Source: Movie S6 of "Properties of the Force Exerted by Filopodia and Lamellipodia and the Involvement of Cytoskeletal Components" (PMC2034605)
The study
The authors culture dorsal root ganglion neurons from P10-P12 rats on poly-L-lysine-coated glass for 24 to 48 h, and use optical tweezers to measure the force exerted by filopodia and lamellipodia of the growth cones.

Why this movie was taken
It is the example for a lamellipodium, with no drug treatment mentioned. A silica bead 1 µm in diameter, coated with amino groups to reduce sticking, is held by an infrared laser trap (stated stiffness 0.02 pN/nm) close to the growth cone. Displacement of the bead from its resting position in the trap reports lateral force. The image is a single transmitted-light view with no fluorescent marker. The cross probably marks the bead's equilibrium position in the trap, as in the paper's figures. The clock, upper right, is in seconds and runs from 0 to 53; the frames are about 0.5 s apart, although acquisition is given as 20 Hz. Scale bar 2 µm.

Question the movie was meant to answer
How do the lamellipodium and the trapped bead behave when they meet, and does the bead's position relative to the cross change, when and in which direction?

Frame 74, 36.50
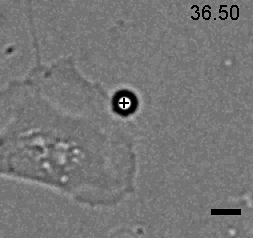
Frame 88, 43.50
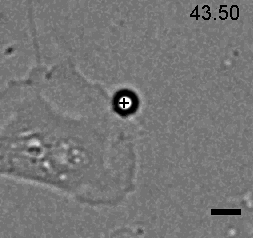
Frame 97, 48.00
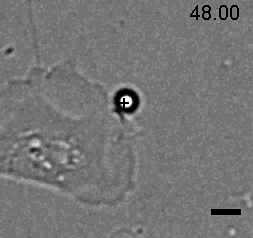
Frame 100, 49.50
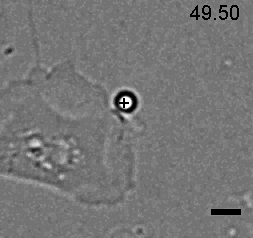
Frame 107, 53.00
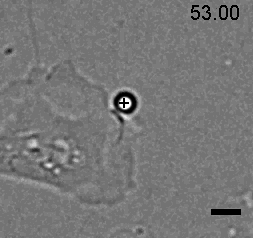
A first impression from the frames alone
Slow lift of the bead, a fast outward step, then abrupt loss of vertical hold. Frames: the bead's dark ring widens slowly from about 37 to 47 s. The outward offset climbs to about 100 nm, then jumps to about 190 nm (3.8 pN at the stated stiffness) by 48 s as a dark forked fold appears. The ring collapses between 48 and 48.5 s. Known: lamellipodia of these neurons displace beads laterally and vertically [PMC3749134] and lift as they retract [PMC4713067]. Inference: a ruffle wedges under the bead, and the lateral peak comes as the bead slides off it. Part of the peak may then be geometric conversion of lift into sideways displacement, not a burst of actin polymerization. If so, peak lateral force alone would misstate what the actin motor is doing.

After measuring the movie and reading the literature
Bead drops while still being pushed sideways
In one contact, the image of a laser-held bead beside a nerve growth cone shrank within about a second as the sideways displacement peaked, and the displacement then faded over seconds; this suggests, but does not prove, that the bead slipped off a fold that was holding it up.

The tests that would settle this, calibrated bead height at high rate with a membrane label, cannot be run on this movie, and looking for repeats came out against generality. None of four other movies repeats it. In the one with a comparable release, S2, the bead's height and lateral position return together in a single frame step. Within Movie S6 only one of three lateral peaks coincides with a ring drop; a peak at 27 s fell with the ring unchanged. What follows concerns one event.

That event is real. The bead's dark ring, tracked on arcs away from the cell, widens from about 13.15 to 13.56 px between 37 and 47 s, narrows to 12.94 px by 48.0 s and to 11.61 px by 48.5 s; noise at rest is 0.05 px. Lateral offset creeps at 5 nm/s, then reaches 202 nm at 48 s, nominally 4 pN. The surge over the last second is 75 nm by the outer ring and 43 nm by the bright centre; the outer fit shows crosstalk with radius, so the smaller value is safer. 'Fast step' overstates it. A dark forked fold appears opposite the displacement.

Debris on the glass is unchanged and the cell is continuous across the collapse, so refocusing or a cut is unlikely. But the larger, earlier ring widening falls in one frame at 15.0-15.5 s, where the whole cell changes by what normally takes about 15 s. This is probably time missing behind a continuous clock, and the lift's beginning cannot be timed.

The best-supported account is that a fold propped the bead off its trap height and slipped to its side. After the ring has returned near its resting size, the lateral offset decays with a time constant of 3.8-3.9 s, whereas a free bead would recentre in under a millisecond. So sideways contact outlasted vertical support. That ring width means height is inferred. Whether the final surge is geometric conversion, as the first reader proposed, or active pushing by the erecting fold is untested; persistence of the push argues against the whole peak being slide-off.

The paper states that beads moved axially as well as laterally and that axial force was not measured. Figure 4b shows the wide ring, 4a a fold beside a bead with a narrow ring, and 4c a lateral trace whose timing does not fit this movie. PMC3749134 measured combined lateral and vertical forces in these neurons, and PMC4713067 describes lifting and ruffling. What is left as new is only the order of events at a single release.

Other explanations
(1) Active sideways push by the erecting fold, release being a consequence, about 27%. For: fold opposite the displacement, push lasting seconds. Against: nothing decisive. (2) Bead adhering to membrane, partly detaching, about 8%. For: slow return. Against: displaced away from the fold; amino-coated to cut sticking. (3) Optical change from membrane beside or under the bead, without height change, about 8%. For: no z calibration; fold touches the ring; offset-radius crosstalk. Against: seen on arcs away from the fold at three thresholds. (4) Optical-axis tilt turning height into apparent offset: could add some 30-60 nm at f31|32 and f97|98, but these also contain real motion, so it is not bounded; at f95-97 the offset rose as the ring shrank, opposite in sign to those two frames. Minor. (5) Refocus, trap adjustment or splice at 97|98, about 2%: debris unchanged, cell correlation 0.961.

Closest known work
Nearest: PMC3749134 (opened, passages): DRG lamellipodia more often displace beads both laterally and vertically, with calibrated x,y,z forces for push and retraction. Left as new: the order at one release (lateral maximum while height is being lost, push outlasting the drop), not described in the passages read. PMC4713067 (opened, passages): lamellipodia lift and ruffle, highest near maximal retraction; vertical/lateral push/retraction classes. Differs: no such sequence in passages read. PMC2034605 (source, opened): axial displacement stated, not measured. PMC5299216 (not opened, abstract): bead bound to lamellipodium moves rearward; different case. Searches 24, 25, 27, 28, 33, 34 found no slide-off paper; they cover only open-access titles and abstracts.

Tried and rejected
Refocus or splice at f97|98: rejected; probable splice found at f31|32. Coupling at other lateral peaks: not found, 1 of 3. S2 as a repeat: height and lateral position return together. Fig 4c as a high-rate trace of this contact: timing does not fit. Bead below rest after release: withdrawn. Tilt as fully excluded: narrowed. Ring width to nm of height: no calibration. 70-degree arc fit: unreliable.

